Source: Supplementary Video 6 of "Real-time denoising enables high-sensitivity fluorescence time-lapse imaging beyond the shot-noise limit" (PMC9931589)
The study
The authors develop a self-supervised deep learning method for removing photon shot noise from fluorescence time-lapse recordings, and test it on several kinds of in vivo imaging.

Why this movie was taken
It tests the method on immune cells in the brain of a living, awake, head-fixed wild-type mouse (C57BL/6J) after a craniotomy, which causes acute brain injury. Neutrophils are labelled by an intravenously injected green-fluorescent Ly-6G/Ly-6C antibody; the label is on the cell membrane. Two-photon imaging of a single plane, green channel only. The movie opens with a title card. Panels, left to right: raw low-signal recording; the same recording after DeepCAD-RT; a synchronized recording of the same field with about tenfold more photons, used as reference. Below each are magnified views of the yellow and red boxed regions. Each frame was integrated for 100 ms; the session lasted 644 s, and a clock in seconds is printed. Scale bars 50 µm (full field) and 10 µm (magnified).

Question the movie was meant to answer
What can be seen of the cells' shapes, positions and any changes over time, and how do the three versions compare?

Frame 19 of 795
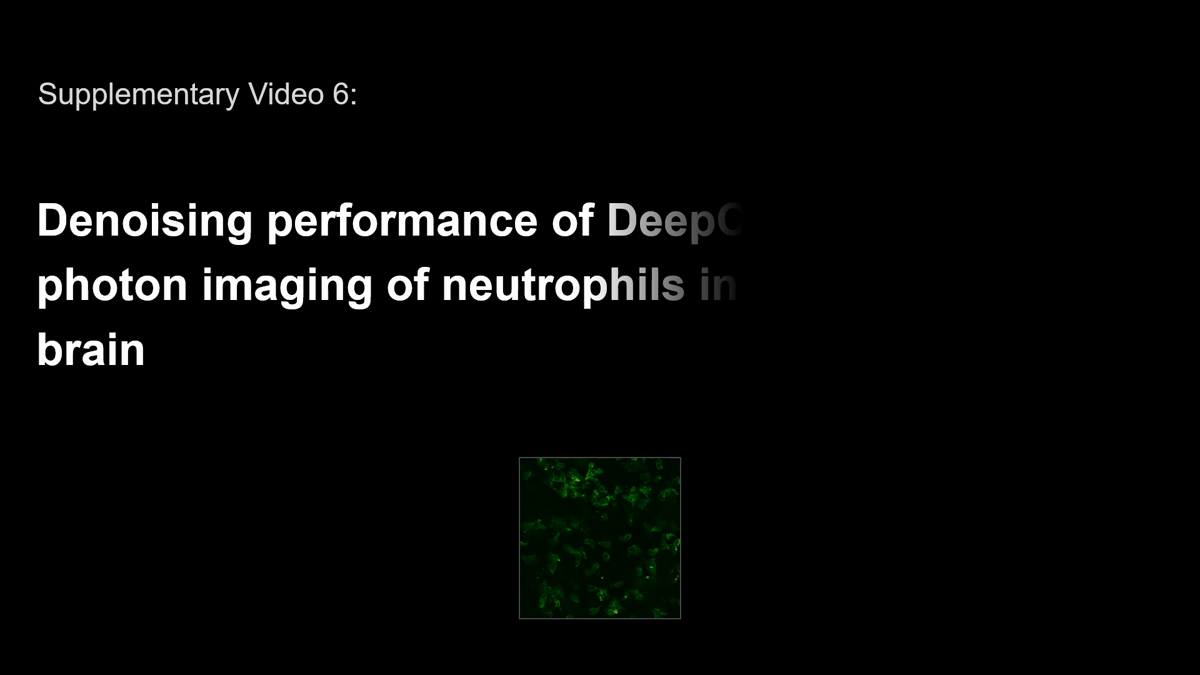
The system is the innate immune response to acute brain injury. Neutrophils normally circulate in blood and are largely kept out of the brain by the vessel walls. From other work, injured cells and activated glia release signals such as ATP and chemokines, endothelial cells display adhesion molecules, and neutrophils then arrest, squeeze out and crawl. A crawling neutrophil pushes its front forward with branching actin and pulls in its rear with myosin, so its outline can change within tens of seconds. Here the craniotomy is the injury, and the injected Ly-6G/Ly-6C antibody marks the surface of the cells, so their outlines should report protrusion, retraction and migration. Ly-6C is also carried by some monocytes, so a few labelled cells may not be neutrophils.

The movie is still on its title card, but the small preview already shows the response well under way: dozens of labelled cells occupy the field, many irregular rather than round, crowded in one area and sparser elsewhere. That fits recruitment to injured tissue, although a still cannot show whether they are crawling, nor whether they lie inside vessels or outside. The recording will test whether low-light imaging, once denoised, preserves these shapes and movements against the tenfold-photon reference.

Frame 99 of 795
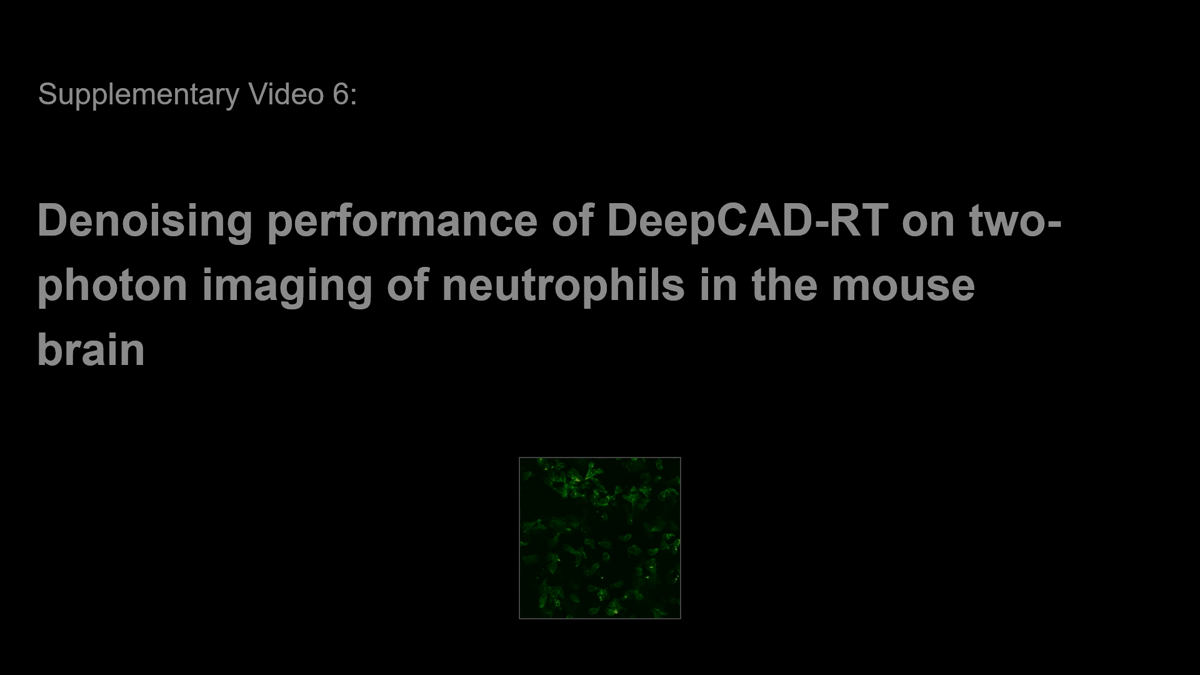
No new neutrophil behaviour can be read over this interval, because the movie is still on its title card and no clock is running. The labelled cells in the preview keep exactly the same arrangement, with the same crowded cluster and the same sparser areas. Their brightness first rises evenly, then holds steady, then falls together with the lettering, so this is the card fading in and out and not antibody being gained, shed or bleached from the cell surface.

The unchanged pattern should not be taken as evidence that the cells have arrested, since the preview behaves as a single still image. Whether these cells are crawling through the injured tissue, probing in place or adhering to vessel walls remains open until the timed recording starts.

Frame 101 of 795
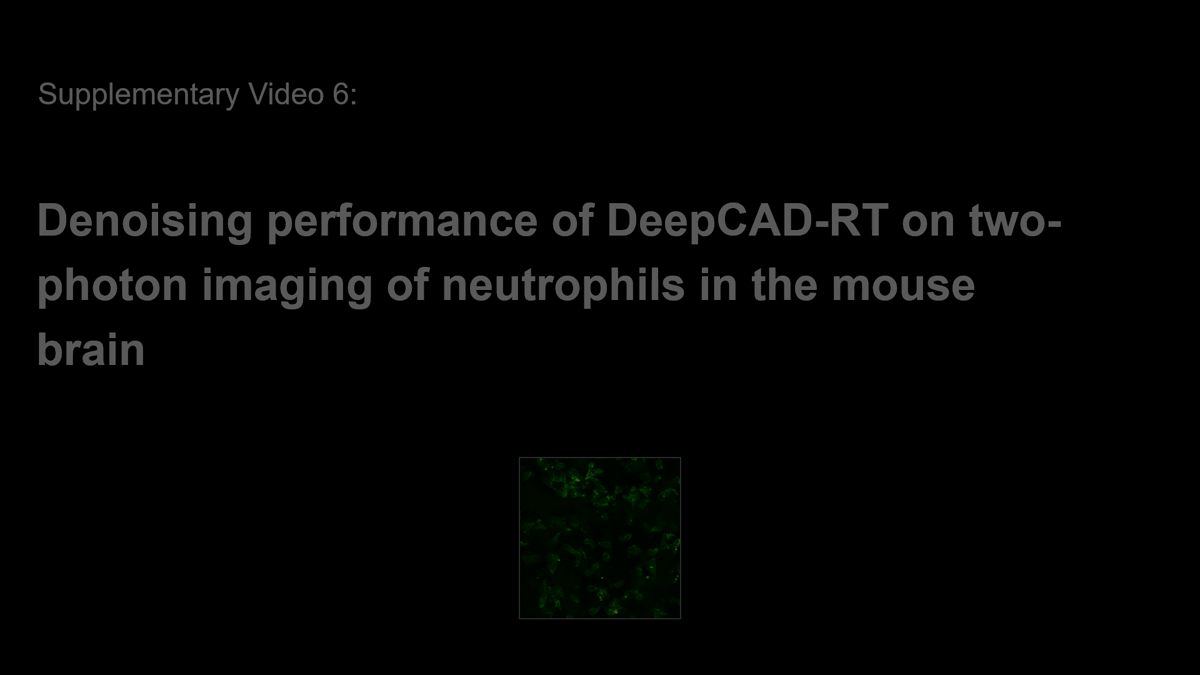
The neutrophils show no change over this interval: the title card is still fading out, and the labelled cells in the preview dim in step with the lettering while keeping the same crowded cluster and the same sparser areas. A real loss of Ly-6G/Ly-6C signal, through bleaching, shedding or uptake of the antibody into the cell, would not dim the printed text as well, so this says nothing about the cell surface.

The interval therefore adds no evidence on whether these cells are crawling, probing in place or held against vessel walls. Those behaviours can be judged only once the clocked recording begins, when the outline of a single cell can be followed over tens of seconds and checked against the tenfold-photon reference.

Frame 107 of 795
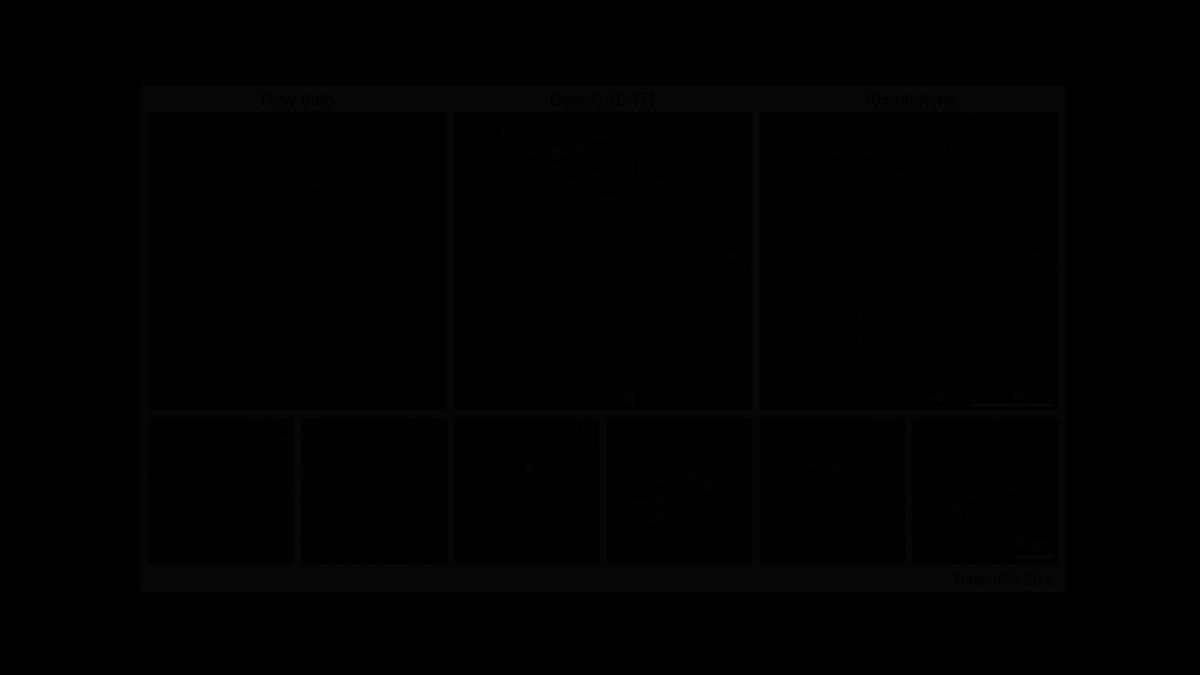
The neutrophils at the injury begin to show as individual cells as the timed recording fades in at 164.20 s, partway through the session. Several look angular or armed rather than round: in the red-boxed group, neighbouring cells carry pointed corners and short arms, which suggests adhesion and actin-driven protrusion.

The panels are still only a few percent as bright as they should be, so just the most strongly labelled membrane survives and apparent gaps or strands are not reliable. In the yellow box, a partly hollow outline with a bright corner spot lies above a thin arc ending in a smaller bright body. The arc is more likely the lit edge of a second, dimmer cell than a drawn-out tail, because the tenfold-photon reference shows signal spread over a broad area there. The reference supports both cell positions and the bright spot, which is probably folded or bunched membrane. The raw data show only scattered photons there, and one time point cannot show crawling.

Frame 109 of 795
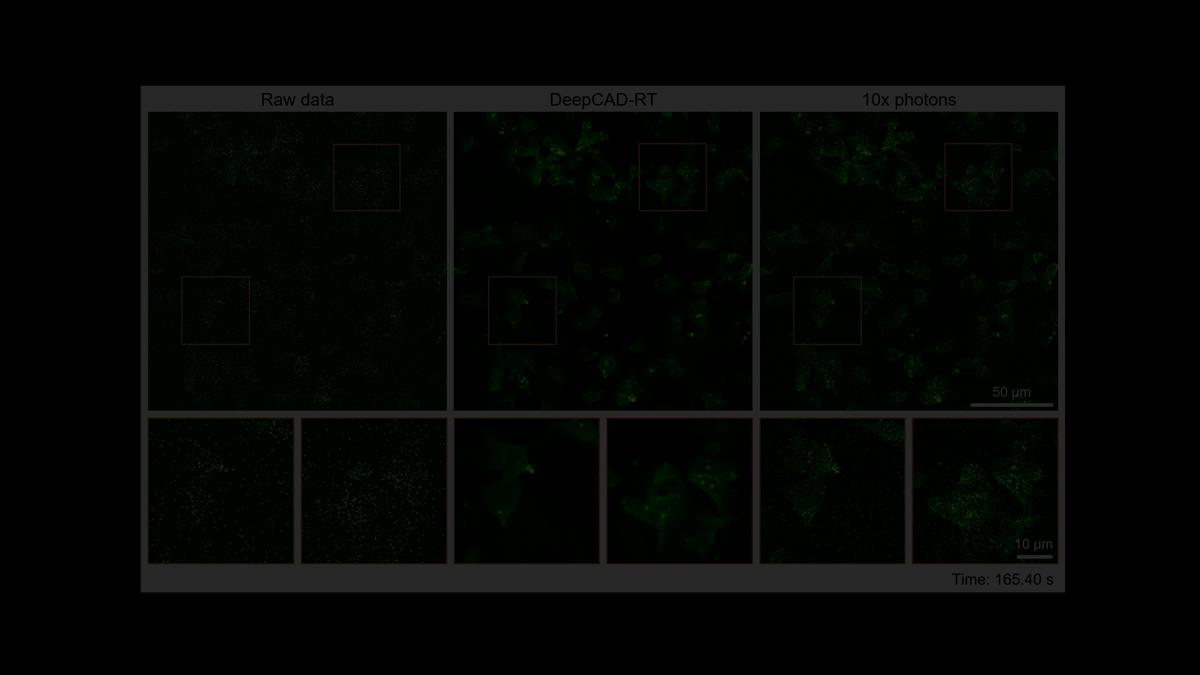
The neutrophils have not measurably moved or changed shape. Only 1.2 s has passed, and at crawling speeds known from other tissues (roughly 10 µm per minute), a cell would advance only about 0.2 µm. As the panels fade in, fainter membrane emerges, and many cells now show a labelled rim around a dimmer interior, as expected for surface-bound antibody.

The arc in the yellow box fills out as the edge of a broad, tapering body. Each of the two joined lobes is about 12 µm long, which favours two touching neutrophils, though one constricted cell remains possible. The tenfold-photon reference supports both lobes.

In the red box, closely apposed cells extend a tapered process and angular corners, consistent with adhesion or polarity. Bright spots within many cells could be folded membrane or clustered antibody, perhaps taken up into endosomes. The raw panel alone barely defines these outlines.

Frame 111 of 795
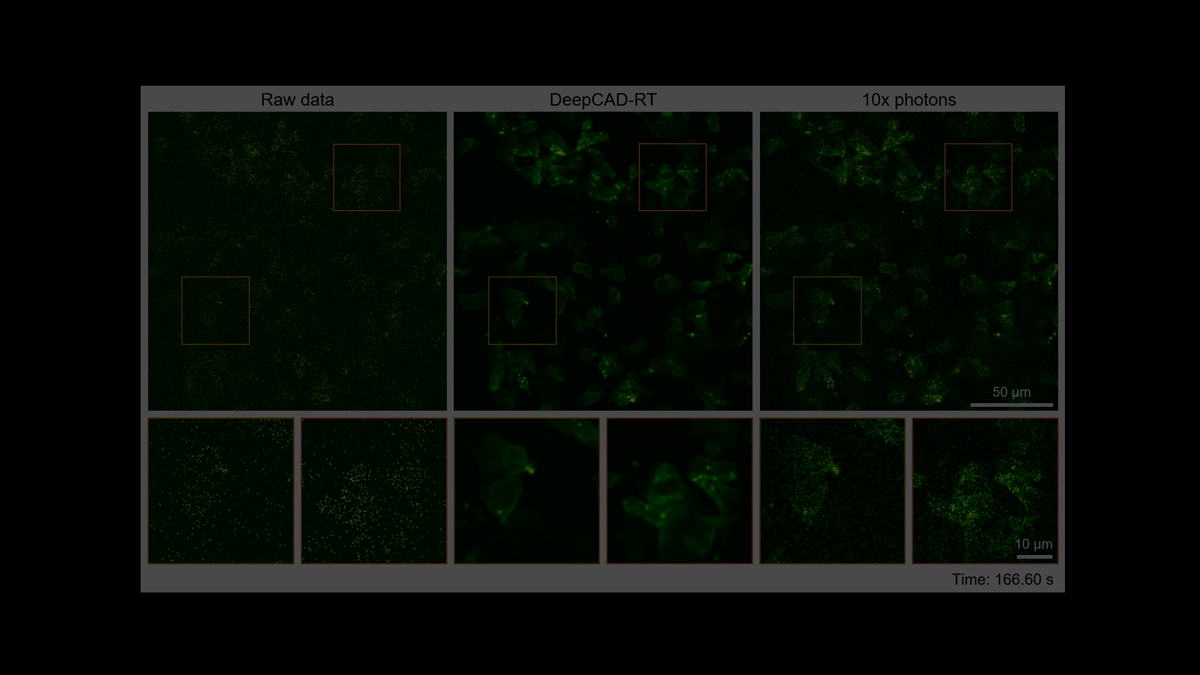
The neutrophils hold their positions and outlines over this 1.2 s step. All of them brighten together with the panel frames, so the fade-in is still running and the cells have not gained antibody. The tissue does not visibly shift either, even though the mouse is awake, so later displacements of single cells can be compared against stationary neighbours.

The clearer label shows that cells differ in where the antibody collects. In the yellow box, each lobe has its own bright spot at a pointed corner or tip, which adds modest support for two touching cells. In other migrating leukocytes, antibody-bound surface proteins can be swept back to the rear, so these tips may be trailing ends, but only movement can show that. A few cells below carry many scattered puncta instead, which probably reflect clustered or internalized antibody. The tenfold-photon reference shows the main bright spots too.

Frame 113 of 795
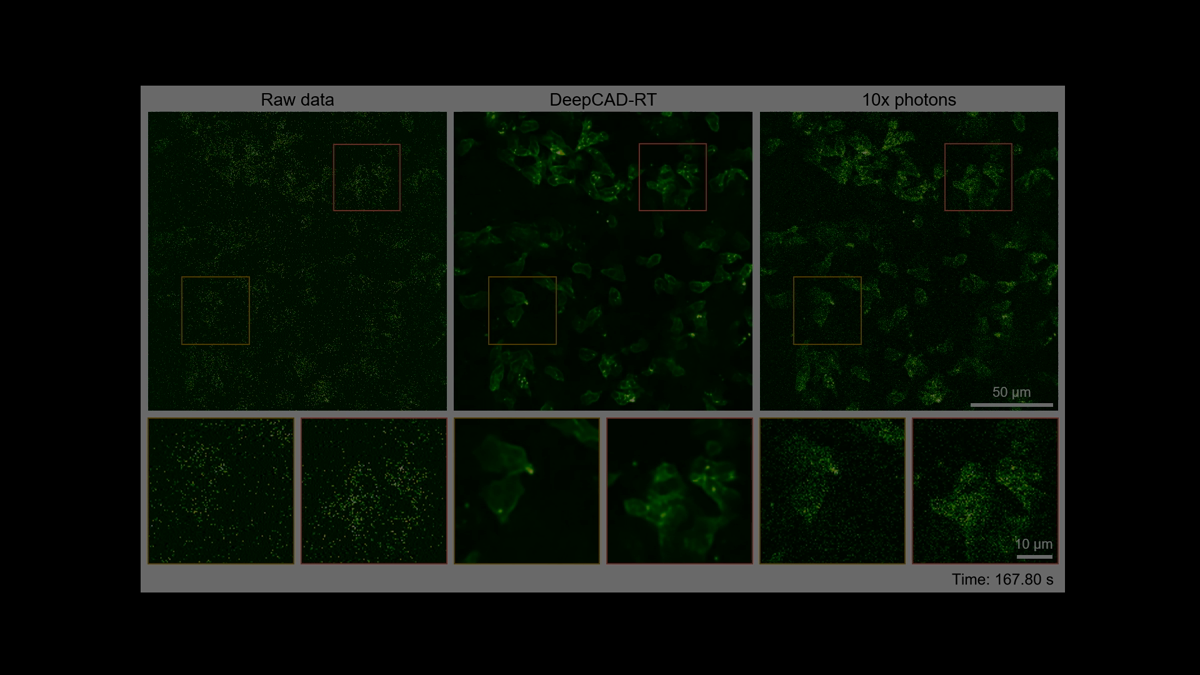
The neutrophils again keep their positions and shapes over 1.2 s. The cells and panel borders still brighten together, so the fade-in explains the stronger signal, not extra antibody binding.

The stillness is informative when added up. From 164.20 to 167.80 s, the recognizable cells stay in place. In other work, capillary blood moves at around a millimetre per second, which would carry a free cell across this roughly 180 µm field in under a second. These neutrophils are therefore not flowing freely. They are probably held by integrin adhesion to a vessel wall or are already in the tissue, and slow crawling is still possible.

The bright spot at the corner of the upper yellow-box lobe also persists, and the tenfold-photon reference shows it too, so it is a stable concentration of label rather than a photon fluctuation. The raw photons there scatter differently each time and only loosely mark the cell.

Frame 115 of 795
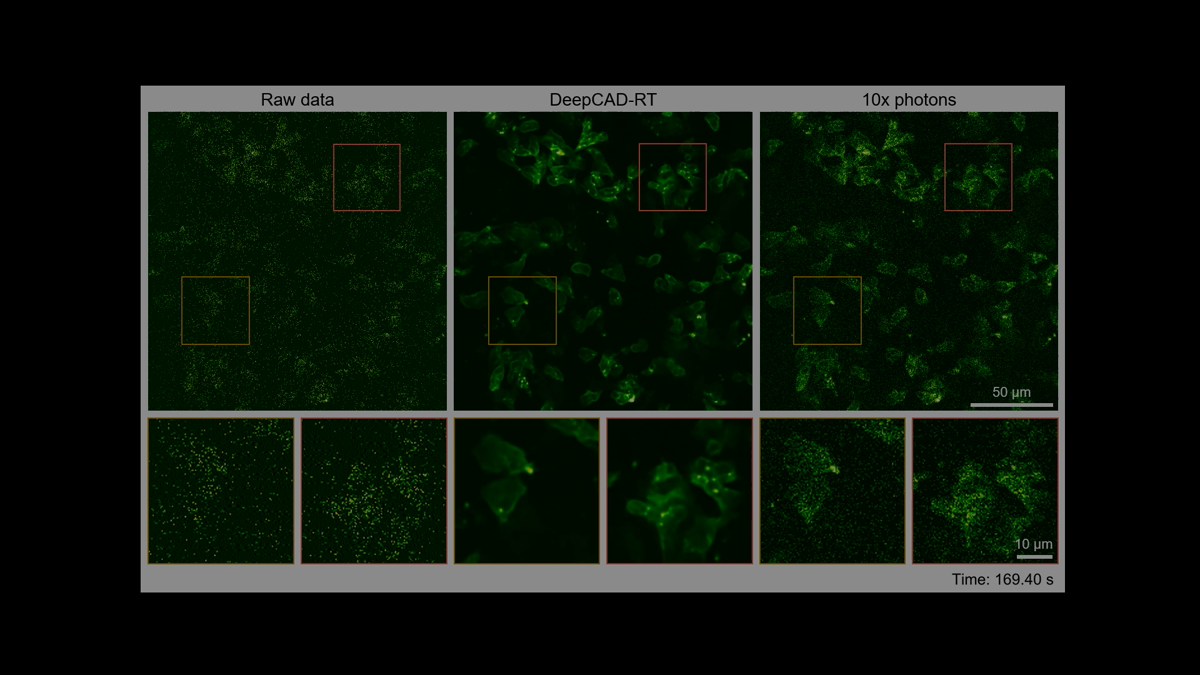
The neutrophils hardly move over this 1.6 s step: most labelled edges shift by only a few tenths of a micrometre, as expected even for crawling cells. The cells brighten with the panel background, so the fade-in is still running.

The small bright spots belong to the cells rather than flickering at random. In the red box, the spots in the upper-right group and the spot just below the brightest one in the central cell were already present in the previous view, and each is found again within about a micrometre. One spot in the lower part of the upper-right group creeps about 0.7 µm in the direction of its cell's tapered edge. Persistent spots like these could be membrane folds, clustered surface antibody or antibody-filled endosomes, carried along as the cell edges forward. The tenfold-photon reference shows the brightest of them but not every faint one. The yellow-box corner spot also persists, consistent with a stable cap or fold of membrane.

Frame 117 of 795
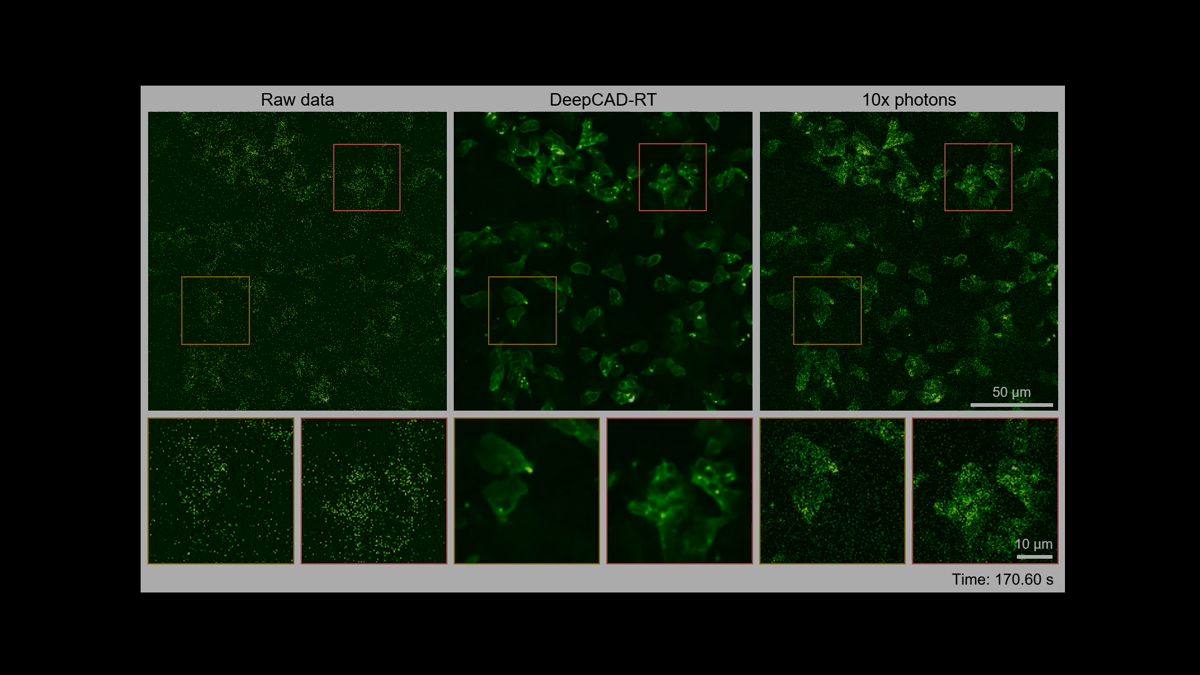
The neutrophils' slow crawling starts to show once the short steps are added up. Each 1.2 s step looks almost still, but since 165.40 s about a sixth of the labelled area has shifted by more than 1 µm, by the same amount in the denoised panel and the tenfold-photon reference. In the red box, the spot in the lower part of the upper-right group has moved about 2 µm in 5.2 s, fast for a neutrophil but within reach of an advancing or contracting edge. Cells this slow are clearly not drifting in flowing blood.

The red-box spots seen before are still present, though the one below the central cell is dimmer, and the yellow-box corner cap persists. They behave as real labelled structures carried with their cells.

In the upper-right red-box cell or cell group, the denoised label outlines several dark pockets with bright spots along their borders. Surface antibody would produce this if the membrane is folded, or if small cells are tightly packed, with label concentrated where membranes meet. The reference is too grainy to decide which.

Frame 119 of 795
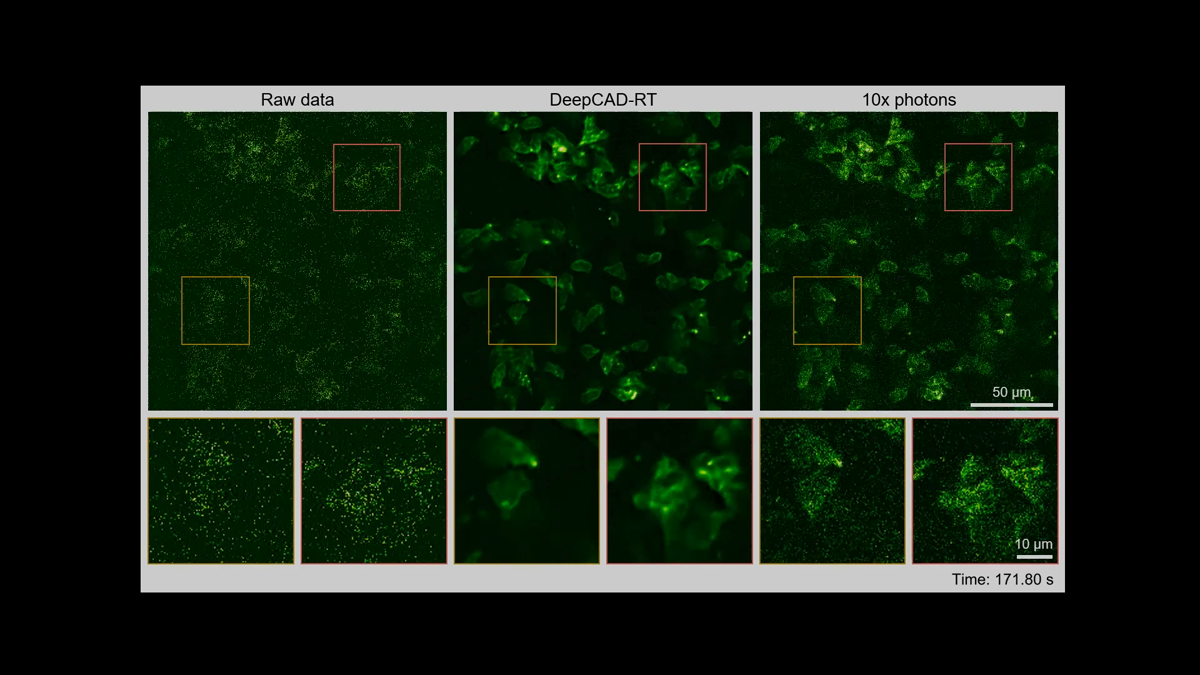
The whole tissue jolts sideways under the microscope, carrying all the neutrophils together. Over 1.2 s every cell in the denoised panel and the tenfold-photon reference shifts by about 2 µm in the same direction, and the outlines blur. Independent crawling could not move so many cells alike this fast, so this is brain movement in the awake mouse, probably from breathing or a body movement.

The apparent changes in single cells mostly follow from it. A cell at the red box's left edge shows more of its body because the tissue has carried it into the box. The dark pockets of the upper-right group and the rim of the lower yellow-box cell look softer because the image is smeared; a small change of depth may add to this. Once the shared shift is allowed for, the two yellow-box cells keep their shapes, the corner cap persists, and a dark cleft lies between the cells, which favours two touching cells.

